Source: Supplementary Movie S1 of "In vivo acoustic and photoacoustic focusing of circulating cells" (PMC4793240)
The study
The authors apply forces from ultrasound and from laser-generated (photoacoustic) waves to cells moving in blood and lymph flow. They test the methods first in glass capillaries, then in vessels of living mice.

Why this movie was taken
It belongs to the in vitro tests that preceded the mouse work. Mouse red blood cells flow through a capillary with a 100-µm inner diameter (called quartz in the figure legend, glass in the text). A small piezoelectric transducer attached to the outer wall supplies the ultrasound. For the matching figure panel the settings were 7.29 MHz and 0.5 W/cm2; flow velocities in these tests went up to 10 mm/s. The picture appears to be ordinary colour light microscopy; no fluorescent marker is mentioned. It is a single view, and printed text says "Ultrasound off" or "Ultrasound on". The first frame is labelled off and the last on. No clock or scale bar is visible in these two frames; frame interval, playback speed and flow direction are not stated.

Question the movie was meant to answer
Does ultrasound affect how red blood cells are distributed in the flowing stream and, if so, how?

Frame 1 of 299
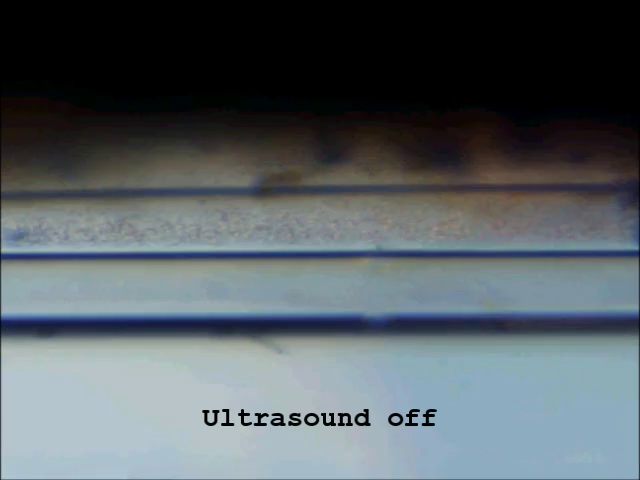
Mouse red blood cells are being carried through a 100-µm capillary, a simplified vessel with rigid walls and none of the endothelium or vessel tone of a living one. Each cell is a flexible, haemoglobin-filled disc about 5.5 µm across (PMC10891711), so many fit side by side across the lumen. In ordinary laminar flow, drag carries the cells along the tube, while shear, wall lift and collisions shift them sideways only modestly.

The experiment asks whether sound can add a stronger sideways force. Red cells are denser and less compressible than plasma or saline, and in other acoustic systems such cells move to the pressure nodes of a standing wave (PMC11021555). At 7.29 MHz, half a wavelength in water is about 100 µm, close to the bore, so a single node along the midline is plausible, though this frame cannot test it.

With ultrasound off, the cells are dispersed, with no concentrated stream, but not evenly. Their fine grain begins about a quarter of the bore in from the shaded wall, is strongest a little past the midline toward the opposite wall, and stops at a thin clear strip there. That strip may be a cell-poor layer or refraction by the curved wall. The fainter grain toward one end may reflect uneven focus or lighting rather than fewer cells. A single frame cannot show flow speed or direction.

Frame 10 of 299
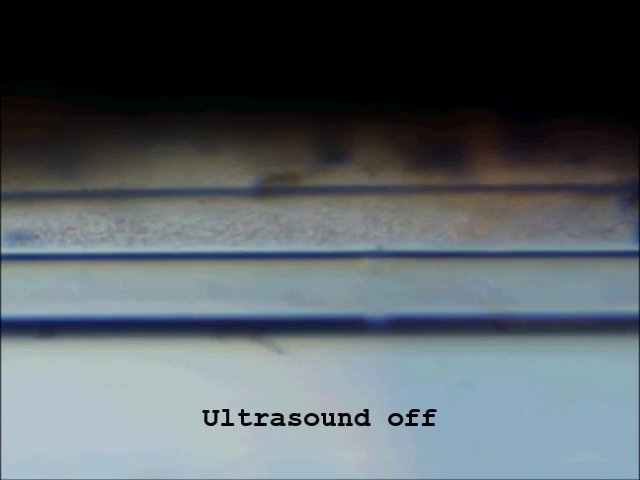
The red cells keep streaming through the tube without sorting themselves across it. Their grain advances by about 8 µm, roughly one and a half cell diameters, with each new frame, while marks on the glass stay put. All of it moves the same way: from the end with the dark patch toward the dimmer, redder end. The distance assumes that the two inner wall lines are 100 µm apart; with no frame interval given, it cannot be turned into a speed. Across the whole interval the cells remain dispersed, with no band forming. Over this short stretch, then, drag, shear and collisions alone do not focus the cells, making this a steady baseline for the ultrasound.

The clear strip beside one wall also persists, but a cell-poor layer and refraction by the curved glass would both look steady, so it stays ambiguous. The fainter grain toward one end holds its place while the cells move, which favours uneven focus or lighting over a passing stretch of sparse cells.

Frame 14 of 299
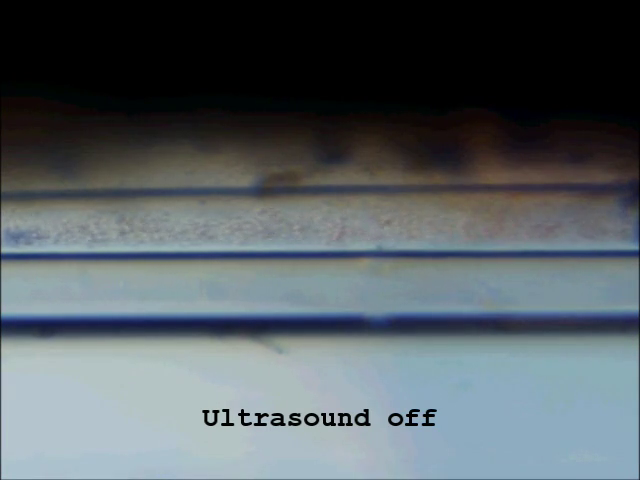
The red cells are still being carried along without gathering into a stream, so the untreated baseline holds. Their fine texture moves steadily downstream past a dark speck near the shaded wall, which does not move and is therefore debris on the glass or perhaps a stuck cell. The grain keeps part of its pattern from one new frame to the next and changes as it travels. Neighbouring cells at different depths or distances from the wall probably travel at slightly different speeds and slide past one another, with collisions adding small sideways steps.

A slightly redder patch appears among the cells. It may be a brief local crowding of haemoglobin-rich cells, but video compression could produce the same tint, and it does not grow into a band.

The cells are less evenly spread than the word dispersed suggests: their grain is weaker beside the shaded wall, although poorer lighting there could also hide them.

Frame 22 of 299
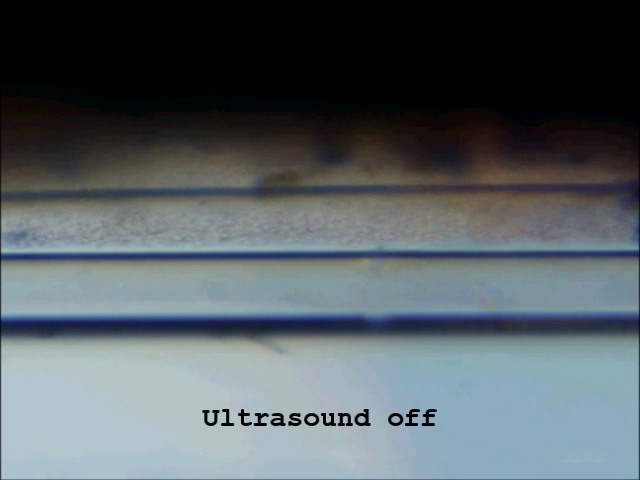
The red cells continue to flow as a dispersed suspension, with no sign of a sideways force strong enough to gather them. Their grain is replaced between frames while the speck by the shaded wall stays put, yet its spread across the lumen is unchanged and no band or widening cell-free zone appears. The cells' small sideways displacements by shear and collisions therefore produce no visible net focusing over this stretch.

The grain now looks a little finer and more drawn out along the tube. Red cells can tilt and stretch along the flow under shear, but motion blur or video compression would give the same look, and the difference is hardly larger than the variation between neighbouring frames.

The reddish tint seen earlier among the cells has not persisted as a patch in one place; a similar tint lies farther along the lumen, but it cannot be traced as one travelling group. That weakens any reading of it as a stable cluster of cells.

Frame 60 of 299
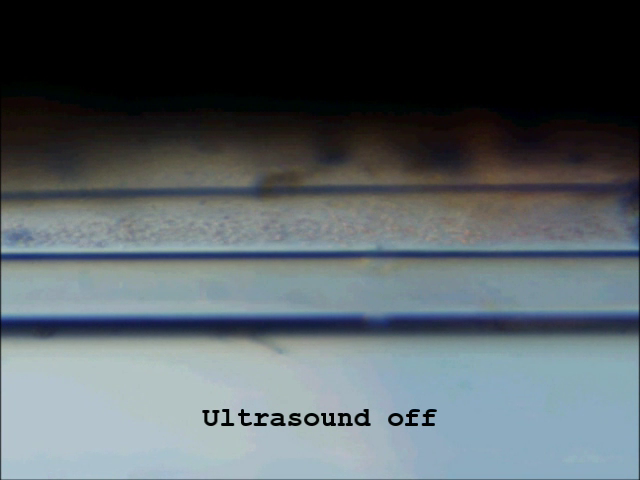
The red cells are still flowing as a dispersed suspension, and this longer stretch without ultrasound extends the baseline. Their grain keeps being renewed while its spread across the lumen stays the same. No midline stream forms, and the grain beside the shaded wall, weak from the start, does not thin further. Any slow sideways process, such as settling of these dense cells or lift away from the walls, is therefore either too weak to show over this interval or already balanced by mixing from shear and collisions.

The drawn-out look of the grain has not progressed. It comes and goes, and the cells now look more granular again, so it gives no evidence of a lasting change in cell shape or alignment.

A dark patch in the lumen at one end stays in place as the cells stream past. It is probably adherent cells or a mark on the glass rather than a travelling aggregate.

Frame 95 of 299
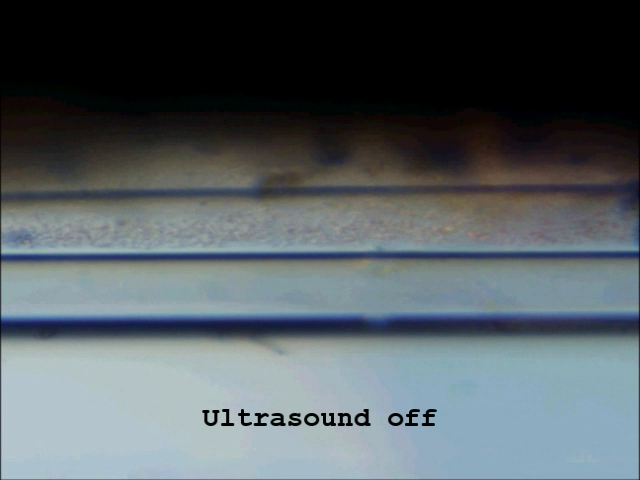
The red cells keep flowing as a dispersed suspension, and nothing gathers them. Their grain moves downstream at an unchanged pace throughout the interval while the fixed marks on the glass stay put, so fresh cells keep passing through the view. Each new set adopts nearly the same spread, which suggests that this pattern belongs to the unforced flow and is not just a transient left over from loading the tube.

The cells also move at different paces across the lumen, about 8 µm per new frame in its middle but only about 5 µm beside the clear strip. Slower cells next to a wall are expected when fluid sticks to it, and some cells therefore travel close to that strip.

The grain stays weaker beside the shaded wall. Since the start its centre has edged away from that wall by only 1–2 µm. This slight shift could be slow settling or a changing supply upstream, and it spreads the cells toward the opposite wall; it is no sign of focusing. Poor lighting or focus could still contribute to the weak zone. The small changes in the grain's contrast and elongation come and go, giving no sign of lasting aggregation or alignment.

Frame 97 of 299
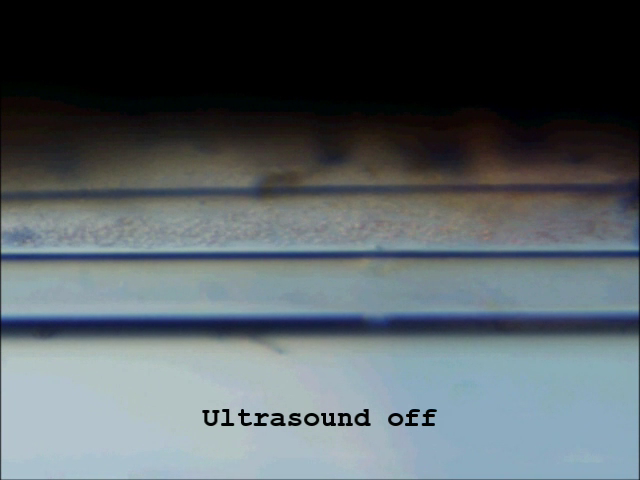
The red cells are still dispersed across the lumen, with no net sideways sorting. Their grain is nearly the same at first, then rearranges in one step while the speck by the shaded wall and the dark patch at one end stay put. The near-repeat is more likely a duplicated video frame than a pause in flow, so it should not be read as pulsing cells.

After the step, the grain is a little coarser and darker in part of the lumen near the fixed dark patch. A few more cells may be overlapping there by chance as collisions shuffle them, but a shift in focus or video compression could do the same. This uneven patch does not extend along the tube as a band, and neither wall gains a clearly wider cell-free zone. With the ultrasound still labelled off, it gives no sign of focusing.

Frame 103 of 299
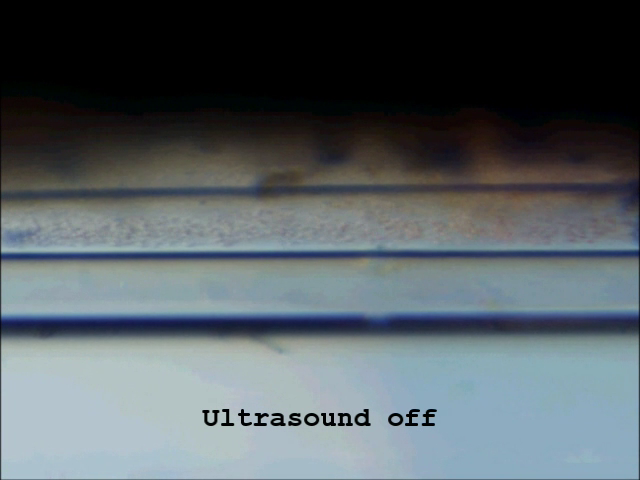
The red cells continue to flow as a dispersed suspension, and with the ultrasound still off nothing is gathering them. Their grain keeps advancing toward the redder end, about 8 µm per new frame in mid-lumen, yet it covers much the same share of the lumen, still weaker beside the shaded wall and ending at the same clear strip on the opposite side.

The coarser grain noted near the fixed dark patch has given way to a finer texture without spreading along the tube. That fits cells carried out of that region, or a passing change in image sharpness, better than a clump held in place. Small dark features do survive for a while as they travel, longest in the slow layer beside the clear strip. Each could be one cell, a few overlapping cells or a small aggregate bound by plasma proteins; shear tends to break such aggregates up, and the picture is too coarse to tell these apart. None grows. The faint reddish tint farther along flickers in one stretch while the cells move through it, so it does not mark a travelling group.

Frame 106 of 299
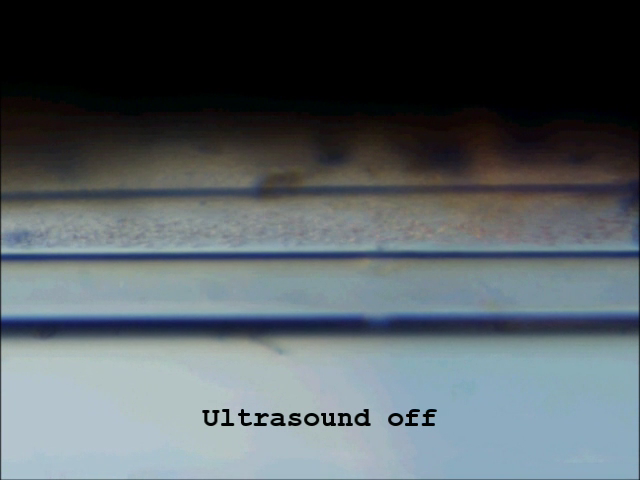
The red cells go on flowing as a dispersed suspension, and with the ultrasound still off their spread across the lumen has not changed. Their grain partly rearranges and looks slightly coarser, but no more so than between neighbouring frames, so it gives no evidence of clumping or of a lasting change in cell orientation.

One steady feature bears on the weak grain beside the shaded wall. The fixed speck lies within that zone and stays visible, so the light there is good enough to show a small dark object. This makes a real shortage of cells near that wall somewhat more likely, perhaps from settling upstream, though the speck may be darker than a red cell or lie at a different depth. If the shortage is real, the ultrasound will act on a stream that is already lopsided, so only a shift from this baseline would count as its effect.

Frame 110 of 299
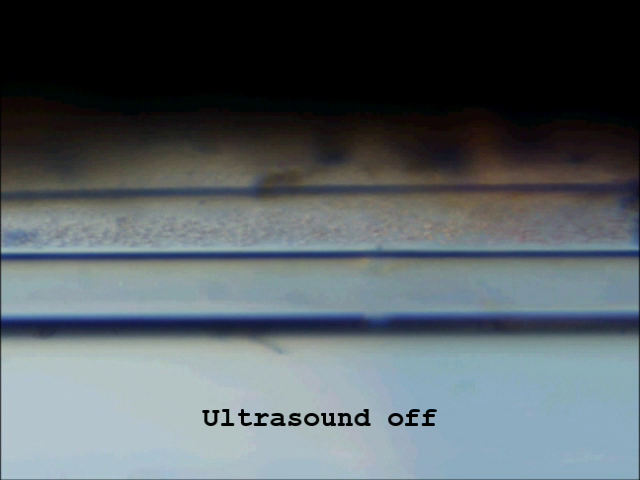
The red cells are still flowing as a dispersed suspension with the ultrasound off, and their distribution across the lumen has not visibly changed. Their grain advances downstream while the speck by the shaded wall stays fixed, and it keeps the same limits: weak beside that wall and ending at the clear strip on the opposite side. Drag therefore still carries the cells along the tube without bringing them together.

The grain looks slightly finer by the end, but it varies this much between neighbouring frames, so it gives no evidence that clumps are breaking up or that the cells are changing shape. Over the baseline so far, the travelling pattern loses its identity fastest in mid-lumen and keeps it longest in the slow layer beside the clear strip. Mid-lumen cells are therefore probably stacked at several depths and sliding past one another, whereas the slow cells by that strip move more nearly as a group.

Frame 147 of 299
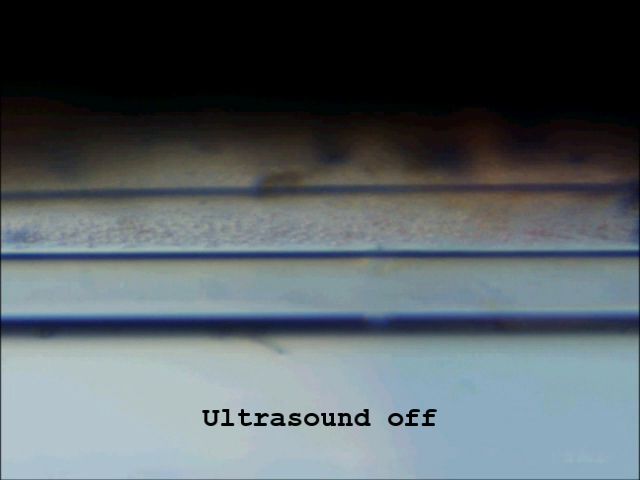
The red cells keep flowing as a dispersed suspension, and almost halfway through the movie the ultrasound is still off. Their grain keeps passing downstream while the fixed marks stay put, and no midline stream forms. The one slow change runs the other way: since the first frames the grain has extended by a few micrometres toward the clear strip, while the zone beside the shaded wall has become slightly poorer. These dense cells may be settling gradually toward that side, or the supply upstream may be changing; the orientation of the tube to gravity is not stated.

The cells also share a narrow range of speeds, about 5–8 µm per new frame, with none detectably faster. In a round tube, cells spread through the full depth should include much faster ones near the axis. The visible cells may thus lie in a slow layer close to a wall, or faster ones may be out of focus.

The faint reddish flecks keep reappearing in the same stretch of the lumen even as the cells there are replaced. More probably, successive cells take on this tint as they cross a stretch where local lighting or focus brings out their haemoglobin colour, although video compression could add to it.

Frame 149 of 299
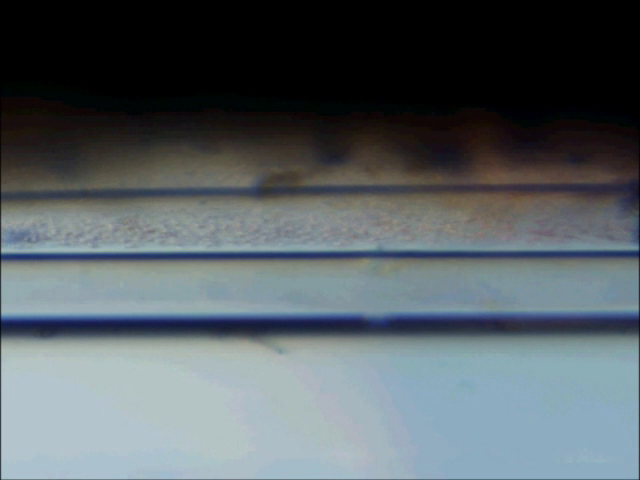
The red cells are still flowing as a dispersed suspension, with no visible sideways response. Their grain is nearly repeated at first and then rearranges, but it keeps the same spread between the weak-grained zone by the shaded wall and the clear strip opposite.

The "Ultrasound off" label has now disappeared and nothing replaces it, so the state of the sound is unstated here. This may mark the approach to switching on, but the cells themselves give no sign of it.

Even if the sound had just started, an unchanged distribution would not rule out an effect. A red cell has to be pushed through viscous fluid across up to tens of micrometres to reach a pressure node. At the stated intensity this probably takes from a fraction of a second to a few seconds, so the first response should be a progressive thinning of cells near the walls.

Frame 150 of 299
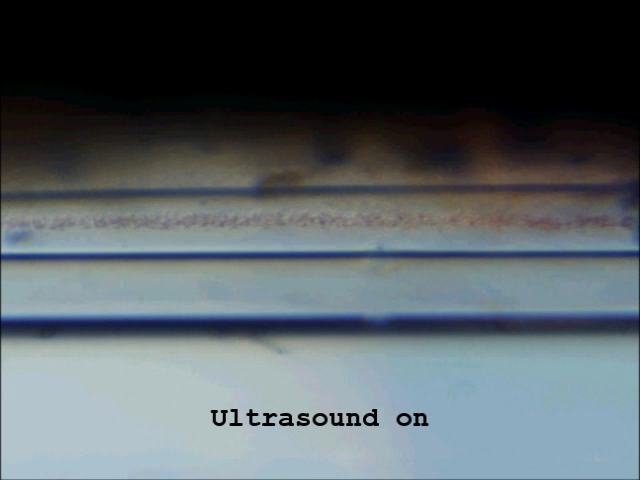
With "Ultrasound on" now shown, the red cells occupy a narrow stream close to the midline, about a fifth of the bore wide, or a third with its sparse fringes. The change is lopsided: fluid clears mainly on the clear-strip side, where the cells had been most abundant, while the shaded margin was already cell-poor. The stream is darker and redder than the dispersed suspension, as expected if more haemoglobin-filled cells overlap in the light path. This fits a radiation force pushing the dense, stiff cells to a pressure node: half a wavelength at 7.29 MHz nearly matches the bore, which favours one central node. Acoustic streaming could contribute, but would more likely stir cells than hold a tight line.

The band appears complete within one frame, so the gradual thinning I expected is not shown. The walls have not moved, yet cells that advanced only about 8 µm per new frame would have had to jump up to tens of micrometres sideways. The recording was therefore almost certainly cut here, and this step gives no focusing time.

The band's central position shows that the earlier lopsided spread does not determine where cells settle. The dark patch at one end stays outside the band, supporting a mark or stuck cells rather than flowing ones.

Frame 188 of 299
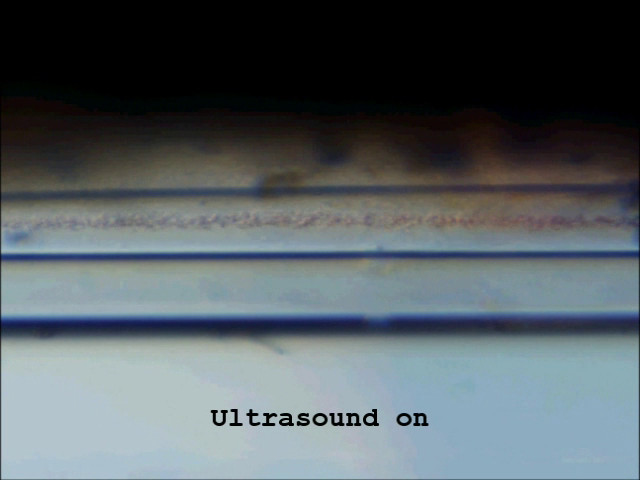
The ultrasound is holding the red cells in a steady midline stream while drag still carries them along. They flow the same way as before, toward the redder end, whereas the speck near the shaded wall and the dark patch stay put, so these cells are not trapped. New cells keep taking up the same narrow path, so the sideways force must act on cells continually, here or just upstream.

The cells also travel differently. Grain along the stream's edges advances about 11 µm per new frame, against 5–8 µm without sound, and grain in the core changes so much between frames that little of it can be matched. Either the cells now ride in faster fluid farther from the walls, or flow was raised when the recording was cut.

The band neither narrows nor drifts, and the fluid on both sides stays clear. Its width probably marks a balance: radiation force presses cells toward a node, where that force weakens, while crowding and collisions push them apart. Small gaps and denser stretches come and go, probably reflecting uneven cell supply.

This single view does not directly separate a round cord of cells from a sheet seen edge-on, which a flat standing wave could also make.

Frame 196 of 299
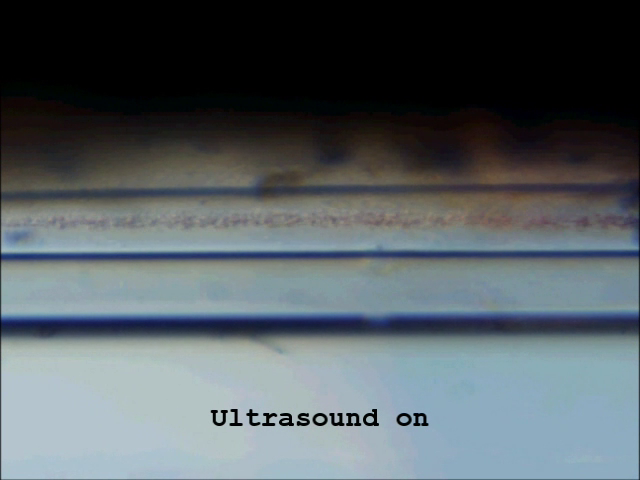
The ultrasound continues to hold the red cells in the same midline stream, with no visible change in its width or position. The cells' grain moves on inside the band while the patch near the clear strip stays put, so flow continues through a stable focus.

The band is about equally narrow along the whole visible length, with no funnel where dispersed cells converge, even at the dark-patch end from which the cells arrive. These cells were therefore probably focused before entering the view, and the sound field here need only keep them from spreading again. Where that convergence happens, and how long it takes, cannot be read from this stretch.

Darker knots of cells within the core lose their identity between frames, which fits passing overlap in a crowded stream better than lasting aggregates. The redder stretch stays in roughly the same part of the tube as cells pass through, which supports the earlier idea that local lighting or focus brings out their haemoglobin colour there.

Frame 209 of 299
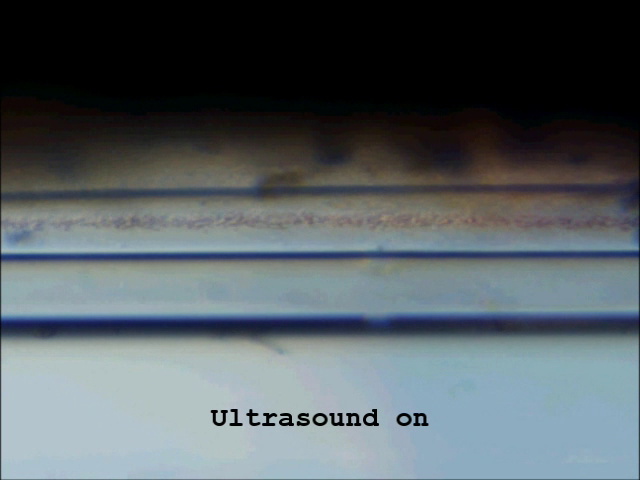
The red cells stay focused in the midline stream while fresh cells keep flowing through it, with no visible change in the band's position or width. Their grain moves on inside the band, and the fluid toward both walls remains largely clear, so the sideways force is still balancing the crowding and collisions that would spread the cells.

The cells form a continuous, slightly ragged stream rather than regularly spaced clumps. Standing waves in other acoustic channels can also vary along the channel and gather cells into beads. Their absence here suggests that any force along the tube is too weak to hold cells against drag. Close packing has also produced no growing aggregates. The few dark features that persist ride along the stream's slower edges and could be single cells or small groups; in the core, cells probably keep sliding past one another.

The grain looks slightly more drawn out at the end, but it varies this much between neighbouring frames, so it does not show that the cells are aligning or stretching.

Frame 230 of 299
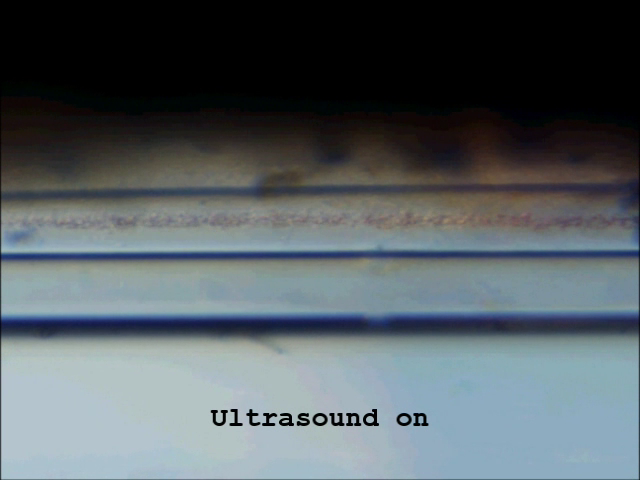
The red cells are still held in the midline stream, and its width and position have not visibly changed. Their grain keeps being replaced between cell-poor margins while the speck by the shaded wall stays fixed, so newly arriving cells are still being focused.

The supply of cells along the stream is uneven. Brief thin stretches appear between denser ones, then fill or are replaced, probably because cells arrive irregularly. The sparse stretches lie on the same line as the crowded ones and do not stray toward a wall. This suggests that the sound field sets each cell's path, rather than cells staying together mainly by sticking to or pushing on their neighbours.

The steady line also gives no sign of the building disturbance that strong acoustic streaming or heating might cause, though weak flows in the clear fluid would be invisible without cells to trace them. Whether the cells would spread again without sound remains untested here.

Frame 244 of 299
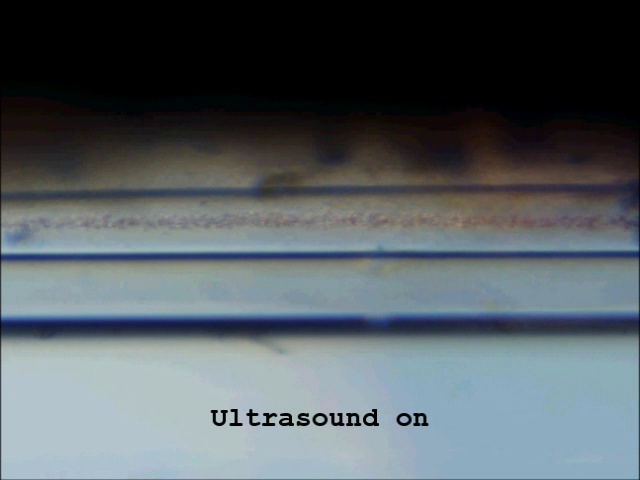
The ultrasound continues to hold the red cells on the midline as flow replaces them, and the stream has not visibly changed in width or position. Its grain moves downstream between cell-poor margins while the speck by the shaded wall stays put. The fluctuations in density along the stream remain brief: a thinner stretch gives way to a fuller one and the grain looks a little paler by the end, with no lasting loss of cells.

Focusing has not made the cells travel at one speed. In the frames since the sound came on, some cells in the core advance about 15 µm per new frame and others probably near 40 µm, although they overlap in the image; those along the stream's edges advance only about 10 µm. A thin round cord at the axis would carry its cells at nearly one speed. This mixture fits cells stacked through the depth of the tube, fast near the axis and slow near its front and back walls, as in a sheet seen edge-on. Faster cells would then keep overtaking slower ones, which explains why the core's grain changes so quickly. Acoustic streaming could also vary the speeds, so the shape remains an inference.

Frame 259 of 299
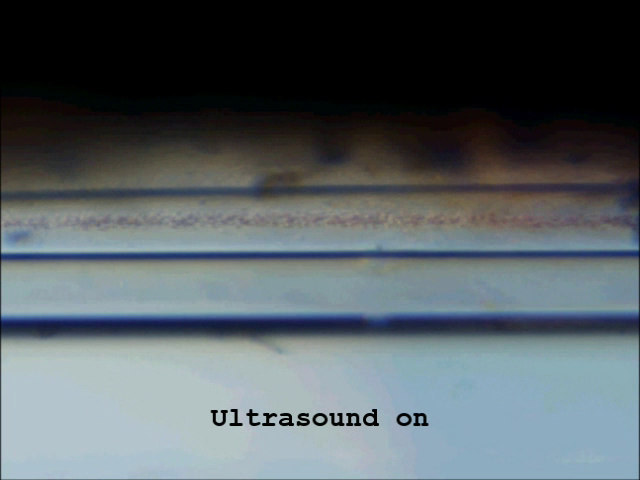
The ultrasound keeps the red cells in the same midline stream, with no visible change in its position or width. The cells' grain moves on while the patch near the clear strip stays put. A darker knot and then a thinner stretch appear near that end, but neither lasts, so they fit uneven cell supply better than growing aggregates.

The clear margins also say something about the sample. A round cord a fifth to a third of the bore wide fills only about 4–11% of the lumen's cross-section, and a central sheet of that thickness, which the mixed cell speeds favour, roughly a quarter to two-fifths. In whole mouse blood, red cells make up about 40–45% of the volume, too much to pack into either shape and leave such clear fluid. The suspension is therefore probably diluted, which would reduce crowding and make focusing easier than in a blood vessel.

